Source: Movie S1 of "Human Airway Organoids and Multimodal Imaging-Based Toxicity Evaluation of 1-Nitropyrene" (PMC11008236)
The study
The authors grow organoids from adult stem cells of human lung tissue, differentiate them into 3D or 2D airway organoids, and use them to test the toxicity of the air pollutant 1-nitropyrene with live imaging, fluorescence, mass spectrometry imaging and lipidomics.

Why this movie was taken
It is part of the basic characterization of the differentiated 3D organoids, described before the pollutant experiments; no pollutant treatment is mentioned for it. Organoids were expanded in Matrigel, then switched to a proximal differentiation medium meant to produce airway epithelium (ciliated, goblet, club and basal cells). In this culture the apical cell surfaces face inward, toward the lumen. Single grey-scale panel, apparently transmitted light with no fluorescent marker, taken on a Nikon Eclipse Ti2 inverted microscope. Frame interval, duration and scale are not given; there is no printed clock or scale bar.

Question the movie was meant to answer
Does a differentiated 3D airway organoid show motile ciliary activity, and if so, where and of what kind?

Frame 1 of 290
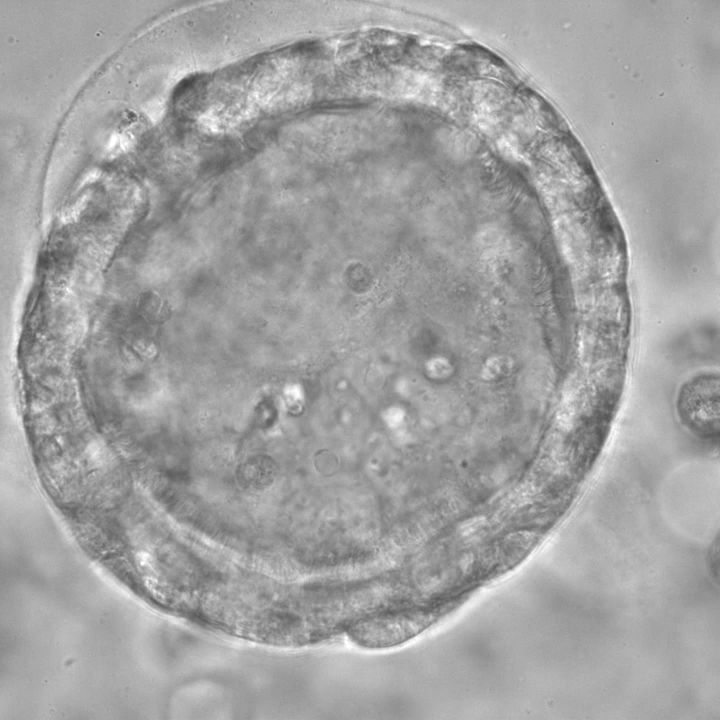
The airway stem cells have built a hollow epithelial sphere, with their basal sides outward and their apical faces around a fluid-filled lumen. The wall is one thick band of cells around a wide cavity, so the epithelium is polarized and probably holds fluid it has secreted. The band is interrupted only at the upper left, where a notch indents the basal surface beside a small cell clump and a thin smooth envelope stands clear of the wall; a single frame cannot show whether the notch is sealed. In human airways, basal cells renew this epithelium, goblet and club cells secrete mucus and protective proteins, and multiciliated cells each carry hundreds of motile cilia. Dynein motors slide the axonemal microtubules, using ATP, to bend each cilium many times a second and push fluid and mucus along. If the sphere is closed, that transport has no exit, and working cilia should stir or circulate the contents.

Differentiation appears to have reached the ciliated stage: fine, hair-like fringes project from the apical surface into the lumen along the right wall and along the lower and lower-left wall. Their patchy distribution suggests ciliated cells interspersed with other types, though without markers goblet, club and basal cells cannot be told apart, and some cilia may lie out of focus. Rounded bodies in the lumen are probably shed or dying cells and clumped secretion, and can serve as natural flow tracers. A single frame cannot show beating; the coming frames test whether these cilia move and do so together.

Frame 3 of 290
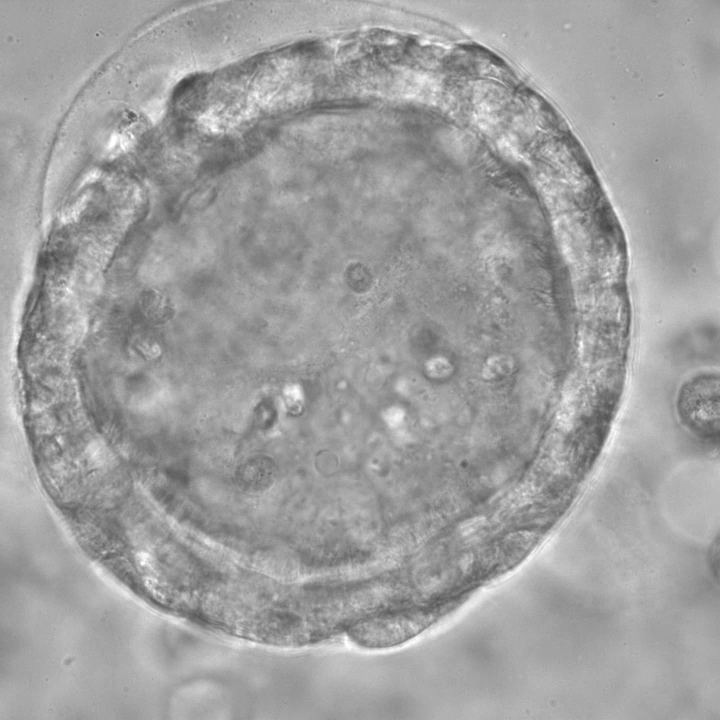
The ciliated cells are active: along the right and upper-right wall their cilia have changed pose within two frames, while the epithelium beneath them has stayed in place. The fringes at the upper right have bent into a different, more clumped arrangement, and those further down the right wall point differently. Movement confined to the cilia fits dynein-driven bending rather than drift of the organoid or focus. Two poses cannot give a beat frequency, stroke direction or degree of coordination.

The mottled shading across the lumen also changes, probably from cilia on the roof or floor of the sphere, out of focus, or from moving secretion. Most rounded bodies in the central and lower lumen barely move, whereas those beside the left wall shift slightly, as expected if flow is strongest near beating cilia. The still bodies may be held in mucus or touching the epithelium, or the interval may be too short, so they are less certain flow tracers than I suggested.

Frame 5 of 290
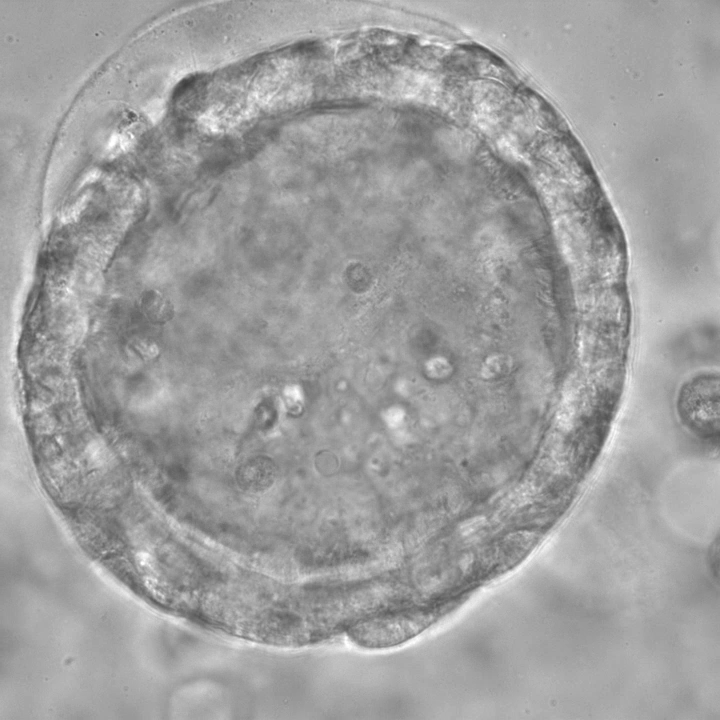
The ciliated cells keep their cilia moving, so the pose change in the previous interval was not an isolated twitch. Along the right wall the fringes have regrouped into darker, slanted bundles, and the upper-right tuft has changed shape again, while the epithelium beneath holds its outline. Repeated bending on a fixed apical surface is what continuing dynein-driven beating would produce, though sparse sampling still hides its rhythm and any wave passing between cells.

The lumen shows little net transport. The central cell-like body, the thin-walled ring and most bright bodies stay put, whereas the bodies beside the left wall and the one nearest the right wall shift or tilt slightly. Nearby cilia are probably rocking them, but viscous secretion or tethering may keep them from travelling. The changing mottling around stationary bodies favours out-of-focus cilia over bulk flow, without excluding moving fluid that carries no visible particles.

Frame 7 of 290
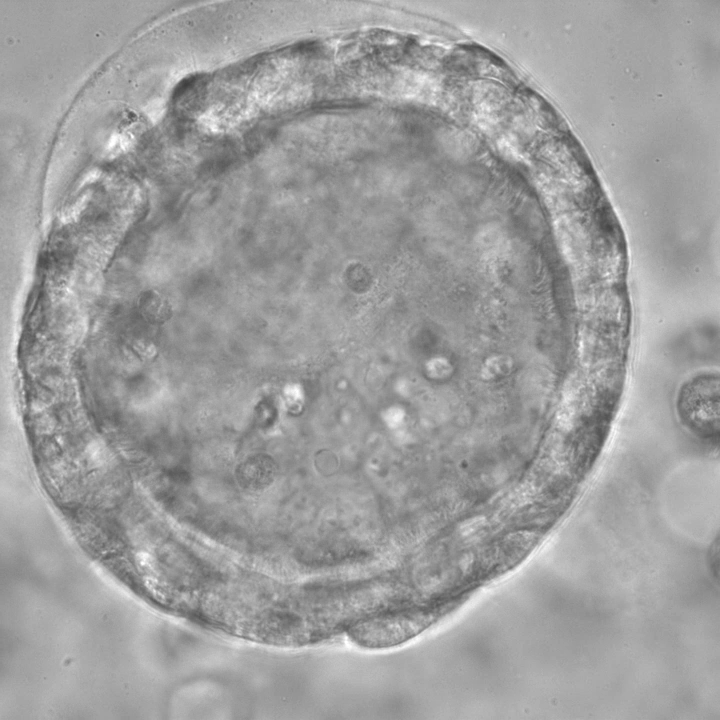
The upper-right ciliated cells have reopened their tuft: the clumped bundle has separated into fine, roughly parallel strands. This reverses the clumping noted earlier, as expected if dyneins bend the axonemes back and forth; a permanently mucus-matted tuft would be unlikely to release so readily. On the right wall, slanted bundles have given way to a comb of curved cilia, with another fan further down.

Cilia at the lower-left wall and along the lower-right wall also stand out more clearly in a new pose, so motility probably extends across several patches of this epithelium. Nearly all the change falls in the final frame step; the near-identical pair before it may be a repeated video frame, so it is not evidence of a ciliary pause.

The epithelium and central bodies hold position, while the left-wall bodies shift only slightly. This still fits local stirring of tethered or viscous contents, with no resolved net flow or stroke direction.

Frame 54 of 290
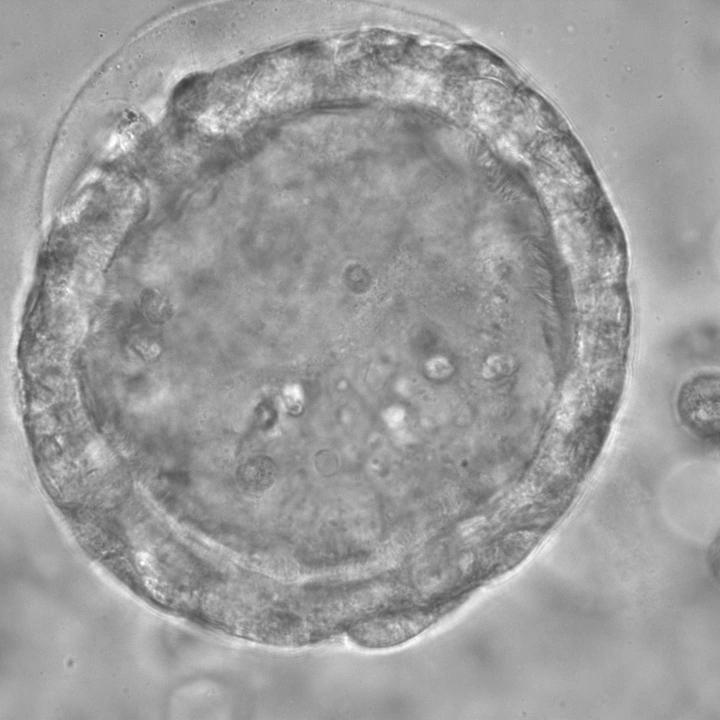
The multiciliated cells sustain their beating: many strokes later, the right-wall and upper-right cilia are still changing pose, while the epithelium keeps its thickness and the lumen its size. The upper-right tuft passes from slanted strands through a tangled, clumped pose and back to a dense slanted bundle within about six frames, and early in this interval its swept pose returned every six to seven frames. This recurrence supports cyclic, dynein-driven bending, although coarse sampling may alias the true rhythm, so I would not assign an absolute frequency. The neighbouring right-wall cilia lean together in slanted groups, suggesting local alignment rather than proving a travelling wave.

The lower lumen gives no net transport: its bright clumps and thin-walled ring rock but keep their places, so they are probably held in a gel or attached to the epithelium. The bodies beside the left wall rock too, and have begun to shift slightly along the wall.

Outside the epithelium, fluid is moving. In the clear crescent under the thin envelope, fine particles stream away from the upper-left notch and along the basal surface, while particles farther out in the surroundings only jitter. The crescent therefore holds liquid fed or stirred from the notch. Fluid leaking from the lumen is a plausible source, but no particle is seen crossing the wall.

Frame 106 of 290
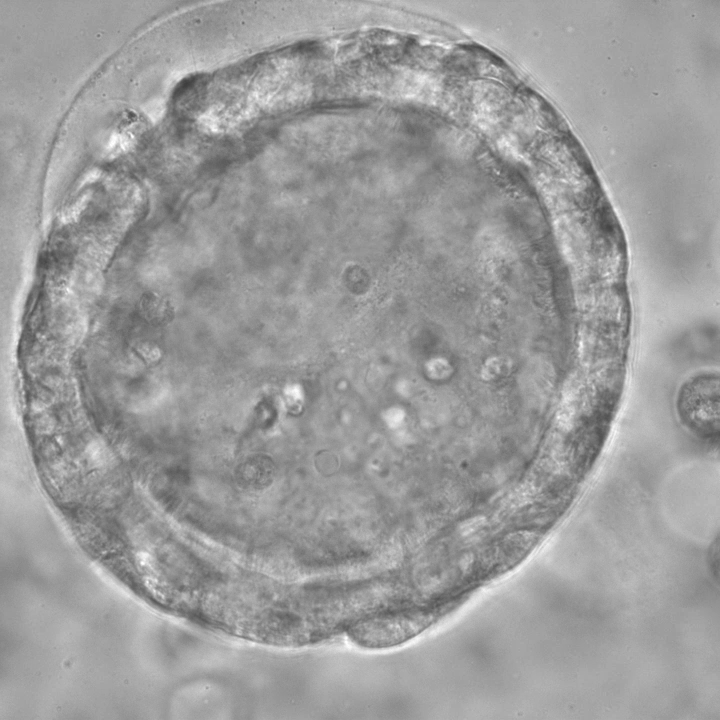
The multiciliated cells keep a steady working state: after many more strokes, their cilia still bend on an epithelium whose thickness and outline have not changed. The upper-right tuft opens from a compact clump into long, swept strands, then gathers into a similar clump after about six frames, much as it did earlier. This recurrence suggests that the dyneins are driving a regular beat with no obvious slowing, although aliasing could hide the true rate. The lower-left fringe also alternates in pose, supporting activity beyond the right wall.

The luminal contents now separate into two parts. In the lower lumen the clumps and ring rock back to the same places, which favours tethering or an elastic, mucus-like gel over a merely viscous fluid. In the upper-left lumen, the faint mottled material, and with it the central cell-like body, creeps steadily from below the upper-right wall toward the left wall. The bodies beside the left wall drift farther along it toward the lower left while they rock. This part of the contents is yielding or flowing, probably pushed by cilia, and the body's adjacent granules stay behind at its edge.

In the crescent outside the basal surface, particles continue to stream away from the notch.

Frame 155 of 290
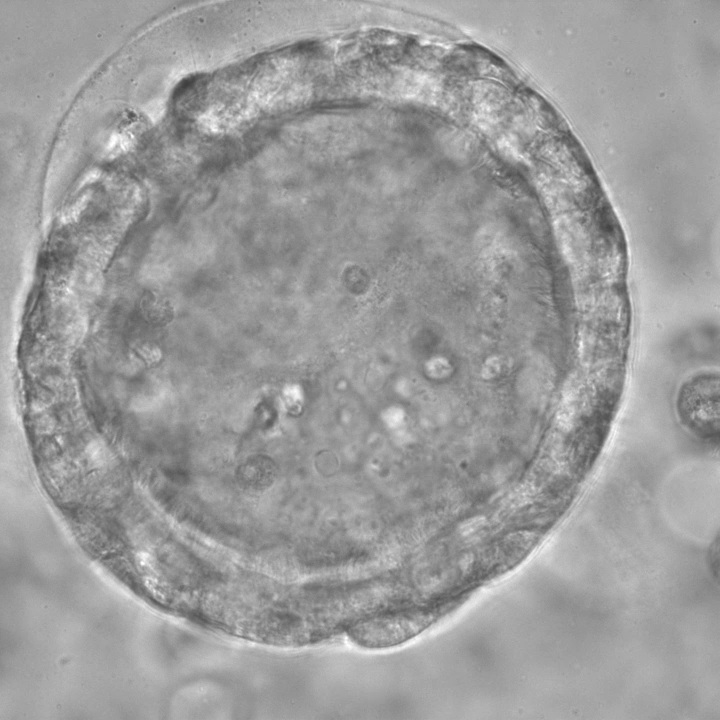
The airway epithelium has not visibly changed state: its multiciliated cells are still beating, and the wall thickness and lumen size are the same. The upper-right tuft again passes from a curled, compact pose to long swept strands and back within about six frames, while the right-wall cilia form a fine, parallel comb. Each patch has so far kept its own rhythm: the cycle repeats about every 6.5 frames in the tuft, a little faster in most of the right wall, about 5.4 frames in a small patch just below it, and about 7.7 frames in part of the lower wall. Only some of the frames are new images, so these are relative rates. Unequal rates mean that separate patches cannot hold a fixed phase, and their steadiness gives no sign that the dyneins are running short of ATP.

The lower and right luminal bodies rock at the rates of the walls near them, so the local beat is being transmitted into the contents. They and the granules beside the central body keep their mean positions, as an elastic, mucus-like gel would allow. The upper-left material and the central body keep creeping toward the left wall, so restraint is local and slow flow persists beside it. Particles also still leave the notch into the outer crescent.

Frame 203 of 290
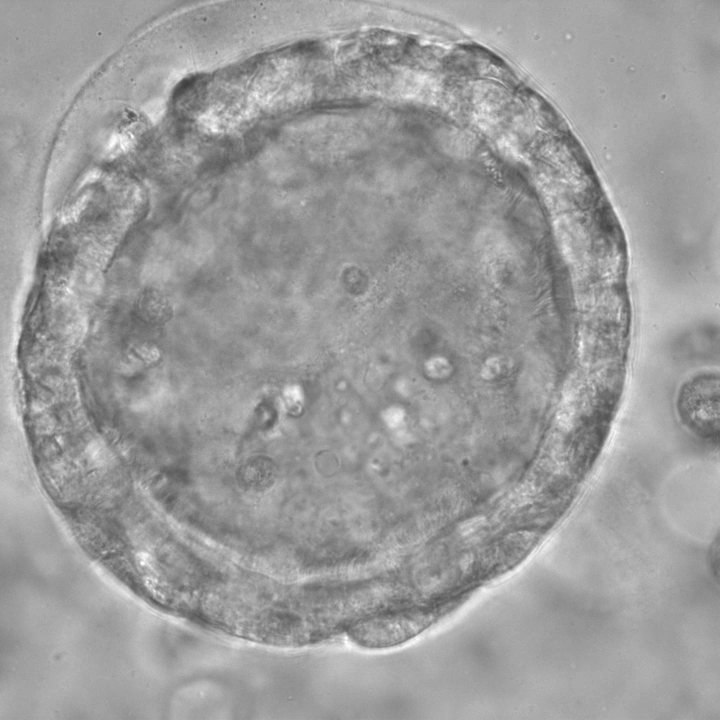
The airway epithelium is in the same working state: its multiciliated cells keep beating, with no change in wall thickness or lumen size and no sign of ciliary matting or detachment. Different parts of the upper-right tuft are in different poses at once: its lower cilia are again in long swept strands, as they were about seven frames before, while its upper cilia show as a tight row of beads. The repeat of the lower strands fits the tuft's earlier rhythm, and the mismatch with the upper cilia suggests that cilia within one tuft are offset in phase. An ordered offset could be a metachronal wave, but these poses do not establish one.

Cilia that look like strands at one phase and dots at another are probably bending through the focal plane, so that they are seen nearly end-on or crossing one another. The beat would then be oblique to this optical section, and its stroke direction cannot be read here.

The granules beside the central body and the lower bodies keep their mean positions, as in gelled secretion. The central body and the upper-left material keep moving slowly toward the left wall, so beating now coexists with slow net transport in one part of the lumen. A dark particle has appeared at the mouth of the notch and is following the outward stream.

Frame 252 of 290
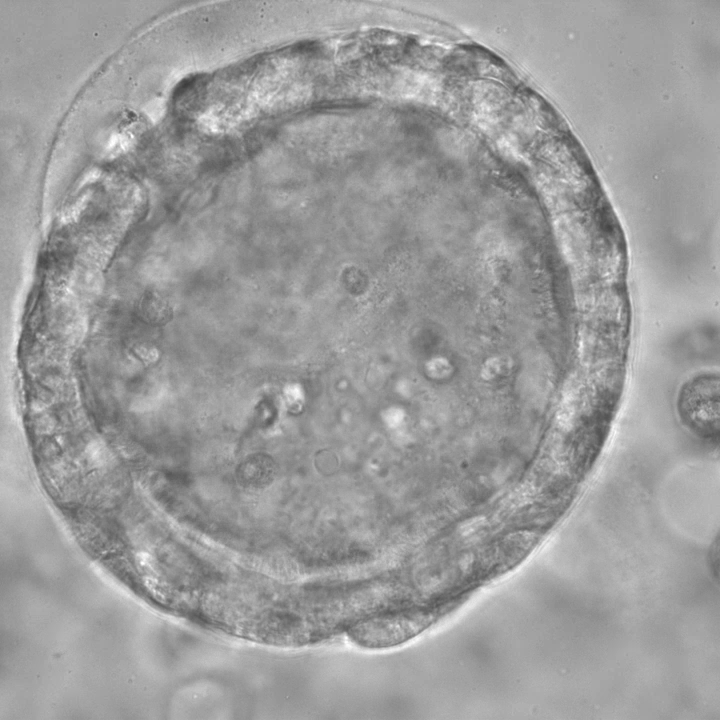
The multiciliated cells are still beating, and the airway epithelium has not changed state: its wall thickness, lumen size and active patches are as before. The upper-right tuft spreads from a dense slanted bundle into broad, swept strands, then collapses to a compact clump.

The right-wall cilia now appear as short, beaded marks, so they too probably bend through the focal plane. They showed a curved comb when beads were last seen in the tuft, so tuft and right wall are not locked to one pairing of poses, as expected of patches whose rhythms differ. In other airway epithelia, neighbouring cells coordinate partly through shared planar polarity and fluid coupling; a partly gelled lumen might weaken that coupling between distant patches.

The granules and lower bright clumps keep their places, while the central body and upper-left material creep a little farther toward the left wall. Outside, the dark particle has moved out of the notch into the crescent, ahead of other particles on the same path, and the stream shows no sign of stopping. A steady outward supply is easier to explain by fluid leaking or being pumped from the notch than by random motion, though its origin is out of view.

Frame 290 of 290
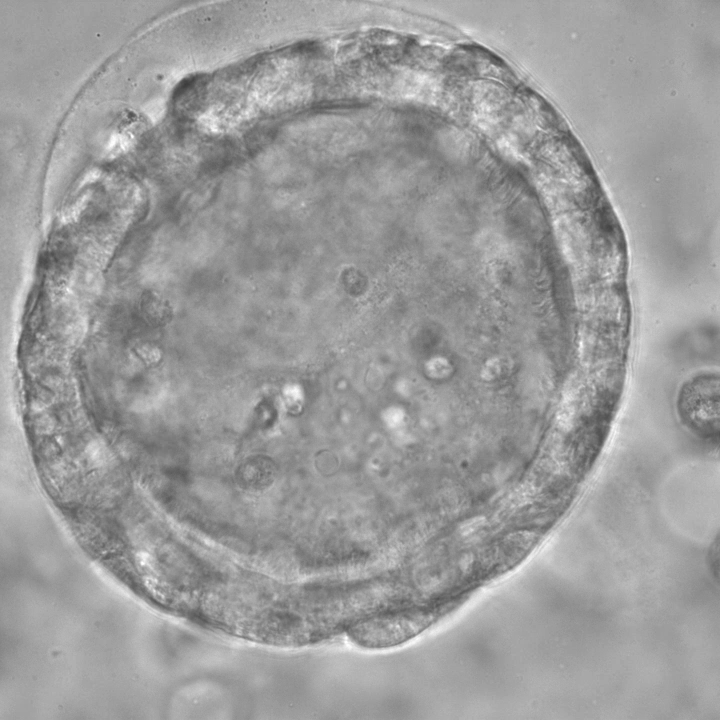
The multiciliated cells are still beating as the movie ends, and the epithelium's wall and lumen are unchanged. The upper-right tuft shifts from swept strands to a compact clump and back to swept strands within about six frames, while the right-wall cilia pass from a curved comb through straighter, slanted poses to a row of distinct, curved hooks. Such strong curvature shows active bending along the shaft. It could be a recovery-stroke shape or tips dragged by secretion, but the sampling cannot separate these.

Each patch has kept nearly the same rhythm throughout, and the rhythms differ between patches. The organoid therefore has sustained, cyclic motility with local coordination at most, rather than one phase-locked beat around the lumen.

The contents have not all stayed put. The central body has crept by about one-seventh of its width and the upper-left material farther, toward the left wall, while the lower bodies and the granules beside the central body end where they began. The lumen thus combines slow transport with an elastic or tethered region. Outside, the dark particle and its neighbours have kept moving away from the upper-left notch. Absolute beat frequency, stroke direction, and whether the cilia drive either flow remain unproven.

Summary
The airway epithelium forms a hollow sphere whose multiciliated cells face inward and beat into the lumen. No time scale is given, and only 161 of the 290 frames are new images; times are frame numbers. At frame 1, hair-like fringes line parts of the apical surface. By frames 3–7 they bend, clump and reopen while the cells beneath stay still, as expected if dynein motors bend the cilia. The beat is regular and lasts to frame 290: the upper-right tuft repeats its poses about every 6.6 frames, and each patch has nearly the same rate in both halves of the movie.

The contents respond in two ways. In the lower and right lumen, bodies rock at the rate of the nearby cilia but show almost no net movement. In the upper-left lumen, faint material creeps steadily toward the left wall, by about a quarter of the central body's width over the movie. The central body, at the edge of this stream, moves about one-seventh of its width, and the left-wall bodies drift early on. Outside the sphere, particles stream from a notch in the upper-left wall into a clear crescent under a thin envelope.

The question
Yes, this differentiated organoid has motile cilia, and the movie answers clearly whether and where. They beat on the apical, lumen-facing surface. Activity is strongest in the upper-right, right, lower-left and lower-right patches, continues along the lower, left and upper walls, and is weakest at the upper left, where out-of-focus cilia or shaken contents may account for it.

The kind is sustained, cyclic bending, with neighbouring cilia often leaning together but no single organoid-wide rhythm. Cycles range from about 5.4 frames in one right-wall patch to 7.7 in part of the lower wall. These are apparent rates and may be aliased, but aliasing would not create differences between patches. Absolute frequency, stroke direction and travelling waves are not established. Slow net transport occurs in part of the lumen; that cilia drive it is likely but untested.

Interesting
First, the lumen is mechanically divided. Rocking at the beat rate with return to the same place suggests an elastic or tethered region, perhaps mucin, beside material that flows. I am confident of the two behaviours, less so of the cause. Microinjected beads, MUC5AC/MUC5B staining and a mucolytic would test it, and stopping the cilia would show whether they drive the creep.

Second, patches beat at different rates, so they cannot hold a fixed phase relation. Confidence is high for the difference and low for its cause: cell maturity, load from secretion and weak coupling are all possible. High-speed imaging with phase maps and basal-body staining would help separate them.

Third, particles in the outer crescent move together away from the notch, fastest at its mouth and by up to about one wall thickness along the crescent over the movie, while particles elsewhere outside only jitter. A leak of luminal fluid through a thin or open part of the wall is the simplest guess; an out-of-plane neighbour or a medium current trapped by the envelope could also do it. No particle is seen crossing the wall, and the luminal stream does not head straight for the notch. A z-stack, a luminal dye, and E-cadherin and laminin staining would show whether the wall is open and what the envelope is.

